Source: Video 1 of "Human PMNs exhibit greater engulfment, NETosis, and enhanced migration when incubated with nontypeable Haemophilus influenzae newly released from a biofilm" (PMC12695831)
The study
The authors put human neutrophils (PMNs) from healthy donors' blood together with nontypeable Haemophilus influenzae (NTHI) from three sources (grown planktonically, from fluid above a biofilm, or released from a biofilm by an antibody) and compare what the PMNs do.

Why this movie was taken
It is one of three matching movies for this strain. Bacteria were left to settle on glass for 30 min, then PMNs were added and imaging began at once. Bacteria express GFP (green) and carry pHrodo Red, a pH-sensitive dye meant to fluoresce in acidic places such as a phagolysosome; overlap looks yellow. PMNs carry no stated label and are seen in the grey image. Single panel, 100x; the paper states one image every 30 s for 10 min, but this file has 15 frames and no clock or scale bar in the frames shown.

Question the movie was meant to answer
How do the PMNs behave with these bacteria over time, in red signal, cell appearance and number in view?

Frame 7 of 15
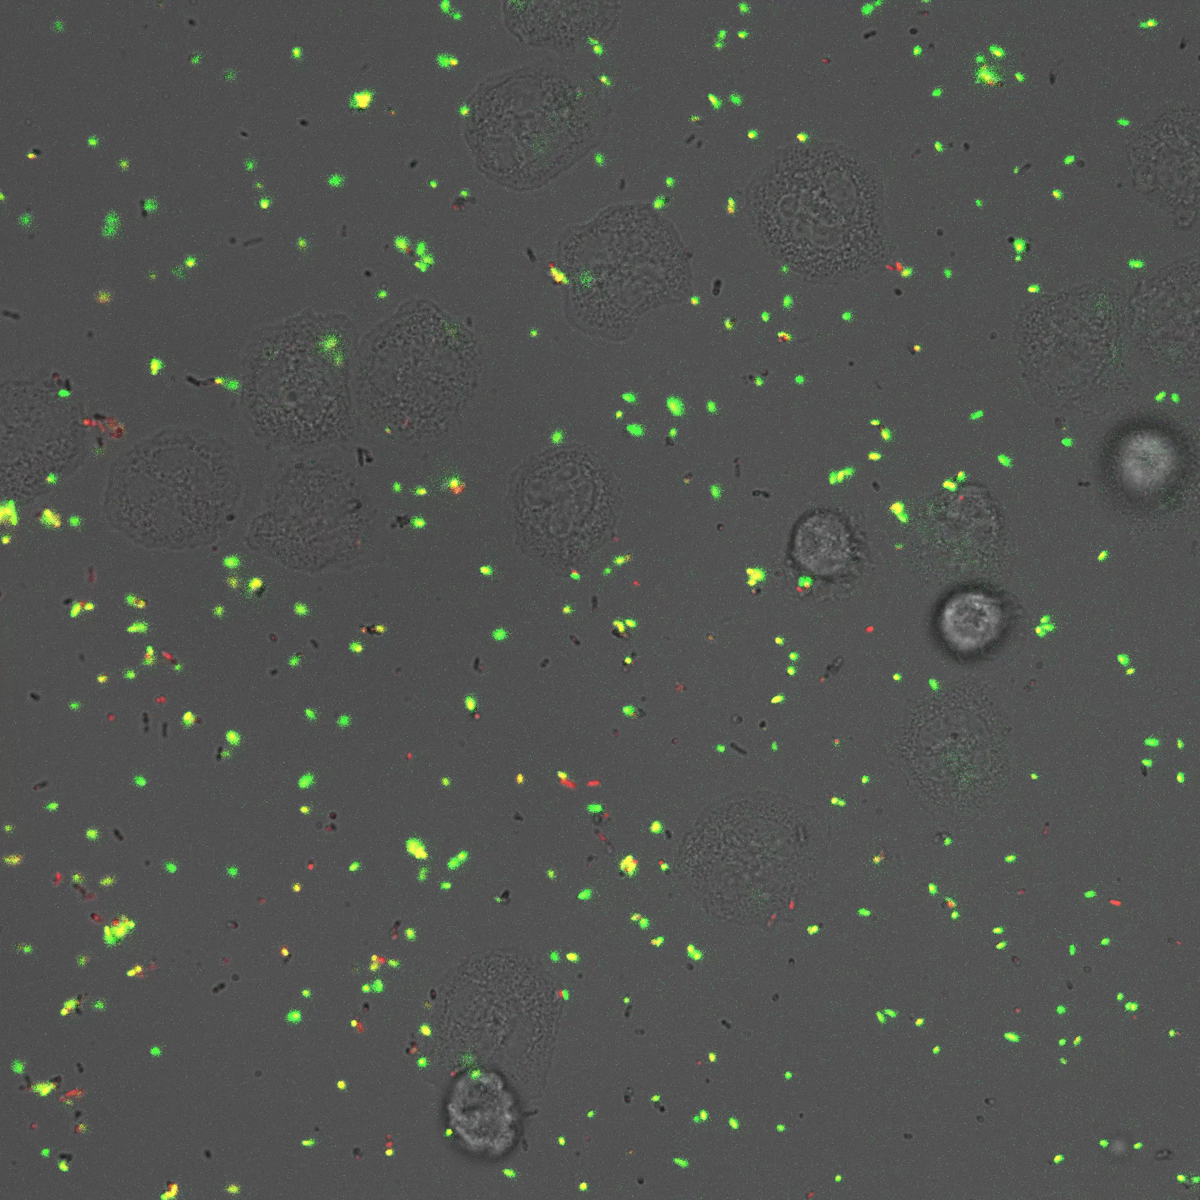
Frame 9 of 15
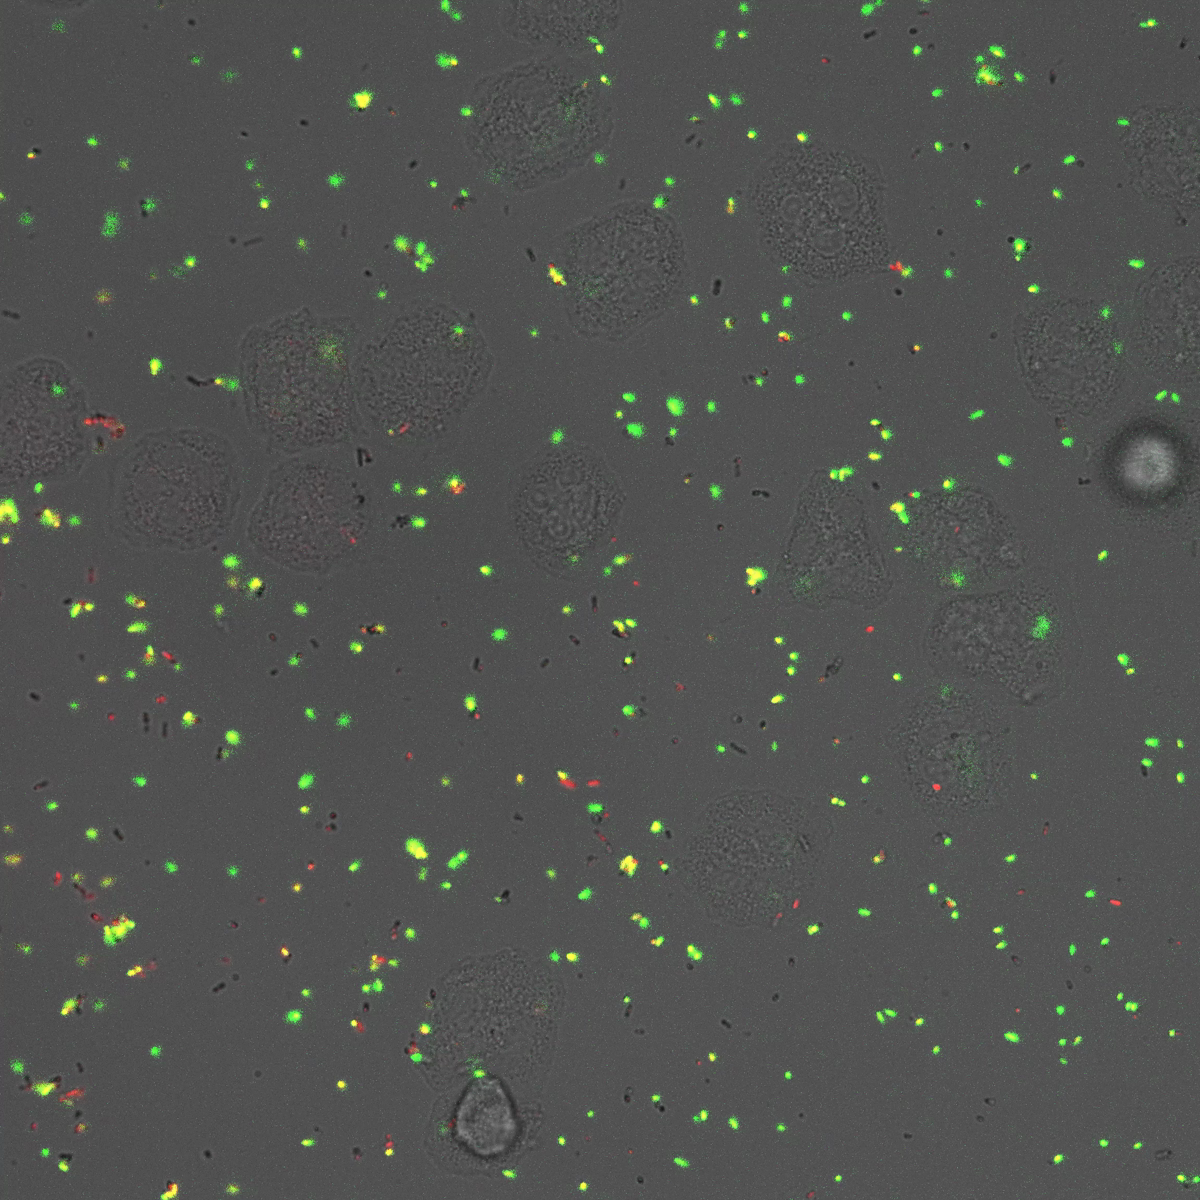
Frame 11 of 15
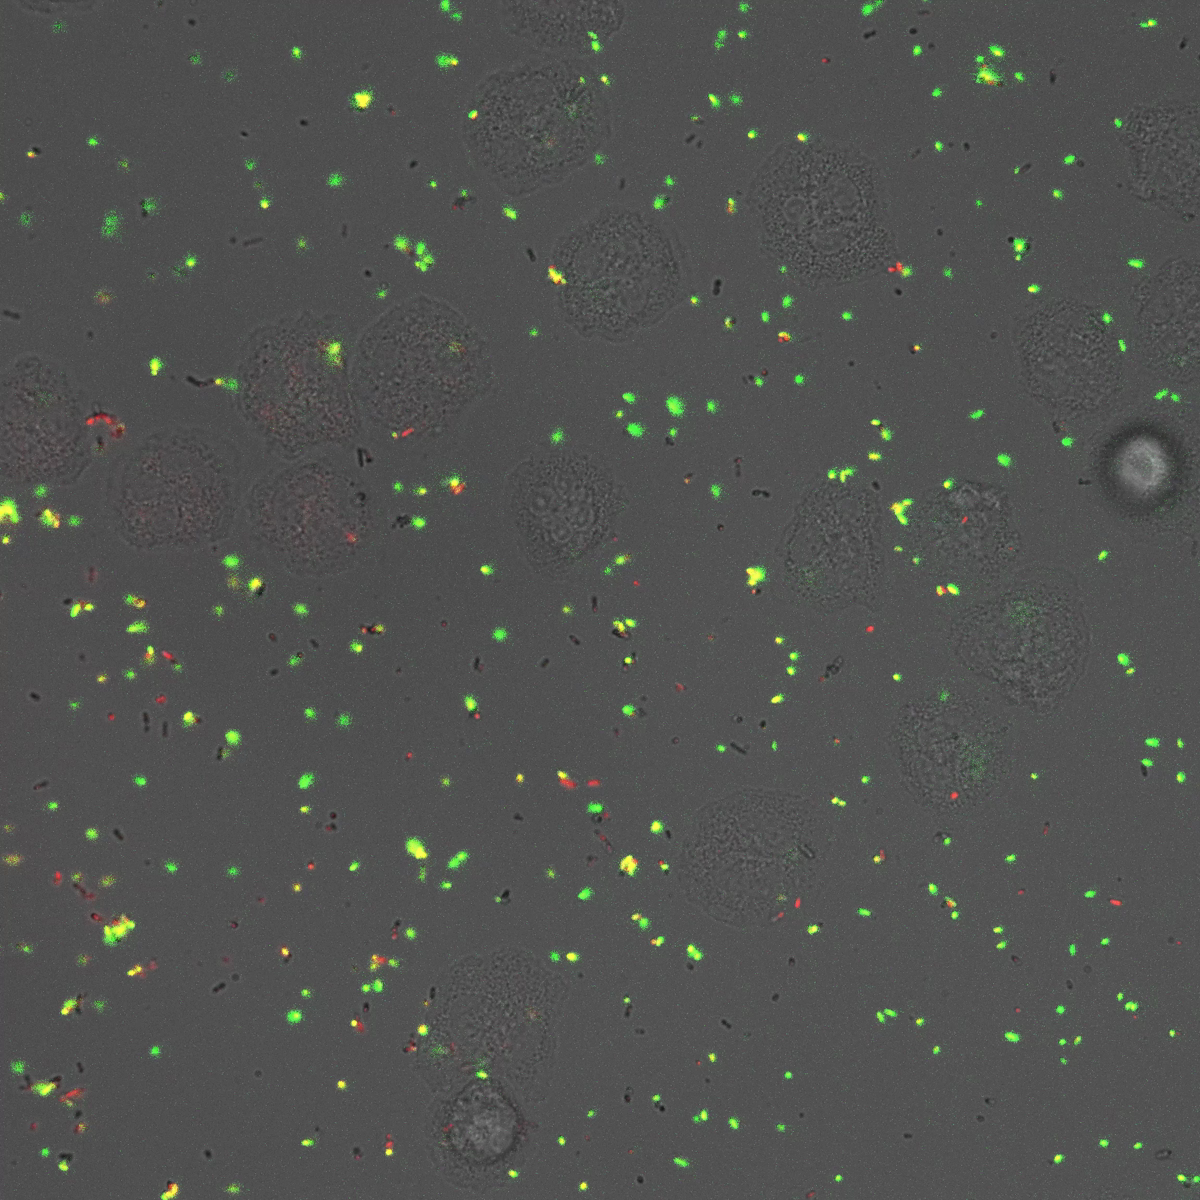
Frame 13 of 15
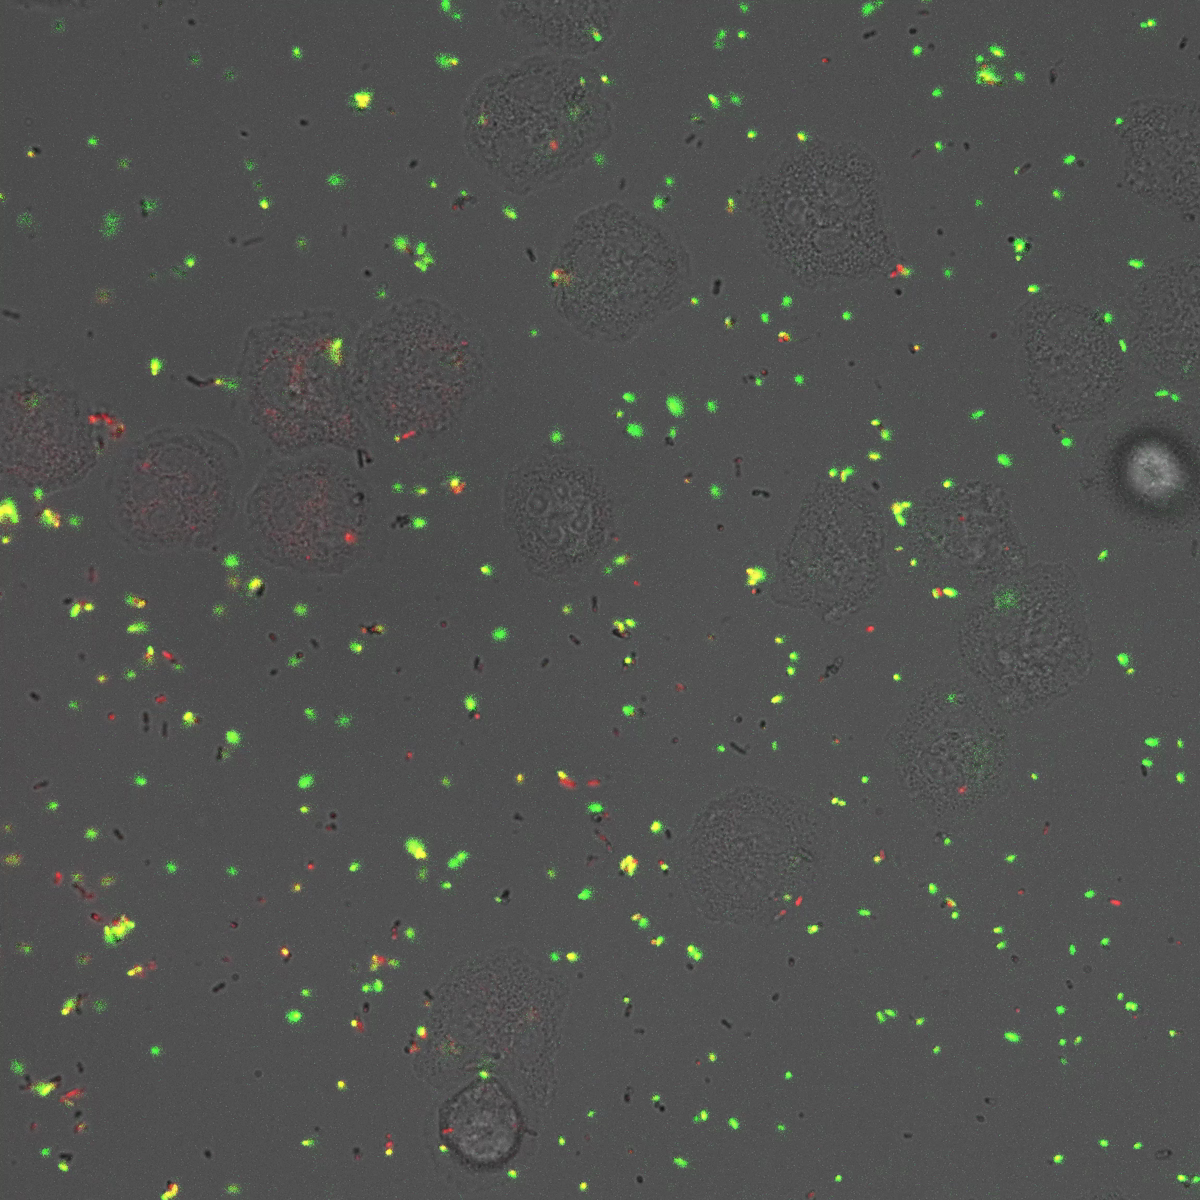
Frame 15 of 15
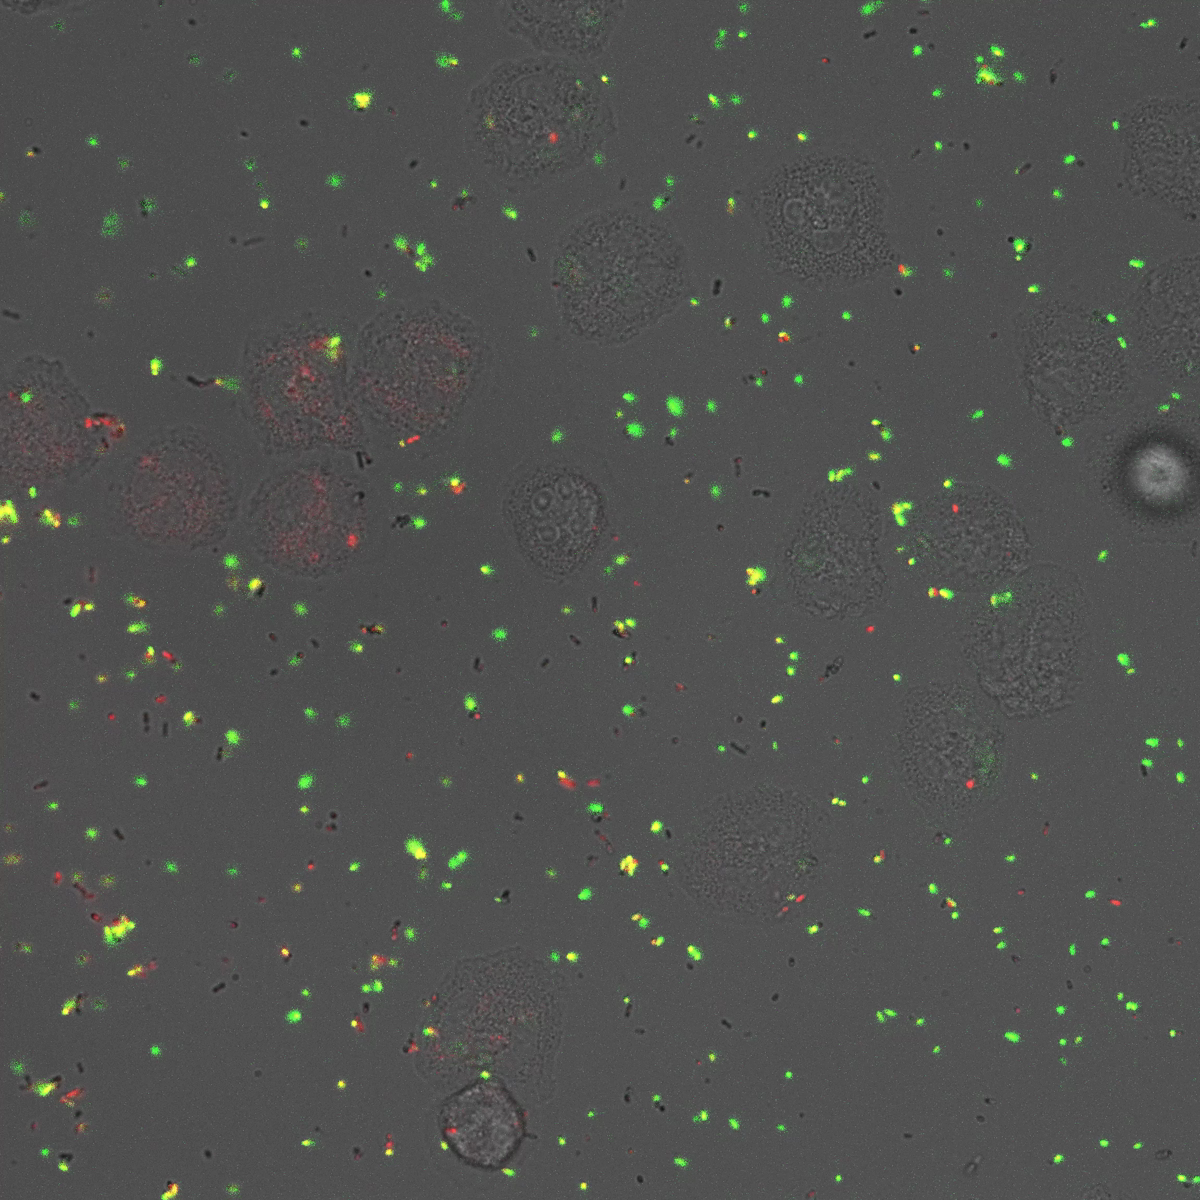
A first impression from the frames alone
One bacterial cluster can be followed as it is picked up, carried as GFP haze and brought back into focus at another edge. Seen: the cluster stays sharp and fixed on the glass through frame 8, blurs as the cell spreads onto it at frame 9, becomes a dim haze that shifts stepwise toward the cell's upper edge through frames 10-14, and sharpens there at frame 15. Inference: the neutrophil detaches the settled bacteria and moves them, probably above the focal plane on its dorsal surface or in a loose compartment. GFP survives several frames of contact, so disappearing GFP here is not the same as killing. The event could be dorsal transport, reversible uptake or release of cargo.

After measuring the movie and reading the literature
Neutrophil lifts and carries a bacterial clump
In one film a spreading human neutrophil lifts a clump of bacteria off the glass, carries it out of focus across the cell and brings it back into focus near another edge, so a green glow that fades at a neutrophil is not by itself proof of killing.

Three limits come first. There is no depth information and no outside-only stain, so surface and compartment cannot be separated. The film ends as cluster A refocuses, so its release is not seen. The fraction of captured bacteria that return was not counted.

Within those limits the first reader's observation holds. The cluster does not move until frame 7; at frame 8 the arriving cell edge nudges it. It then blurs, its peak drops about sixfold, and it travels about 54 px in small steps to the upper-left edge of the cell, sharpening from frame 12 to 15 though not fully. Its starting place empties and its final place was empty before. Neighbouring bacteria stay sharp and the image does not drift. After allowing for the fading of 52 stationary spots, about 86% of the green returns. This is one cluster in one cell.

Repeats are fewer and weaker. In the neighbouring cell a spot fades to near background and a sharp pair appears about 70 px away, but the link is near the search limit, and the pair still creeps, so setting down on glass is probable only. A third case in this movie lacks its pick-up. Video 3 has one round trip seen by eye; Videos 4 and 7 have none that can be traced, and Video 2 was not testable. Other captured bacteria in the same group had not returned by the last frame. New sharp spots were not convincingly enriched at cells in this movie, and not at all in Video 7.

The likeliest account is that the cell detaches the bacteria and carries them rearward above the focal plane. The microscope looks from below, so raised height is a reasonable inference. An ordinary phagosome drifting into a thin edge remains a serious rival, because haze also sharpens inside cells that turn red, and missing red in a blurred cluster is weak evidence.

The source passages and both imaging figures do not report this. The supplement reads fading green as uptake in two other strains; here, in the GFP strain, fading green returned once it refocused. That is a caution, not a recount.

The nearest precedent is Neisseria carried from front to rear of human neutrophils and removed from a surface; macrophages lifting bacteria with a lamellipodium is the other. What remains new is the organism, the glass-settled setting and the signal's return.

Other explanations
1. Ordinary closed phagosome moved to a thin cell edge (about 35%). For: fast uptake is expected, refocusing inside cells occurs. Against: no red gain seen, but this is weak: a sixfold loss of focus would leave red of about 1,000 counts, close to the measurement offset of -255 to -878.
2. Uptake then expulsion (about 5%). Possible for the second cell; no vacuole resolved.
3. Other bacteria settling (under 3% for A). It does occur: some new spots appear abruptly without haze in Video 7 and the main movie. A has a continuous track and emptied origin.
4. GFP quenching then recovery (under 5%). Quenching alone should not widen the spot (rms 8.8 to 10.8 px).
5. Stage focus drift (excluded): nearby bacteria stay sharp in the same frames.

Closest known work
PMC3174955 (opened, keyword passages) is nearest: piliated Neisseria meeting the pseudopod of a human neutrophil are transported on the plasma membrane to the uropod, and a PMN can remove a microcolony from an epithelial cell and carry it off; it cites similar bead transport. Same: human PMN, live imaging, front-to-rear carriage, removal from a surface. Left as new: H. influenzae, bacteria pre-settled on glass, and the fade and return of the green signal; setting down on glass is only probable.
PMC3791455 (opened, keyword passages): macrophages lift surface-bound E. coli with a lamellipodium, then engulf them.
PMC3716708 (opened, keyword passages): scores bacteria missing from glass as phagocytosed.
PMC6734394 (abstract only): non-lytic exocytosis of Cryptococcus from neutrophils.
PMC5299216 (abstract only): beads carried on lamellipodia.

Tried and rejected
Whether new sharp spots favour cells: the first test gave 7 of 7 against about 27% of area, but bacteria add texture themselves. With a ring measure it is 4 of 6 against 0.37 in the main movie, not convincing; 9 of 9 against 0.54 in Video 3; 7 of 7 against 0.89 in Video 4, uninformative; 4 of 8 against 0.51 in Video 7, no enrichment.
Cell centroids from a texture mask merged neighbours and were unusable, so direction is by eye.
Acidification during carriage: not testable, red is below detection in the haze and already marks bacteria on glass.
Red fading of stationary spots was not measured, so equal red before and after is not a corrected recovery.

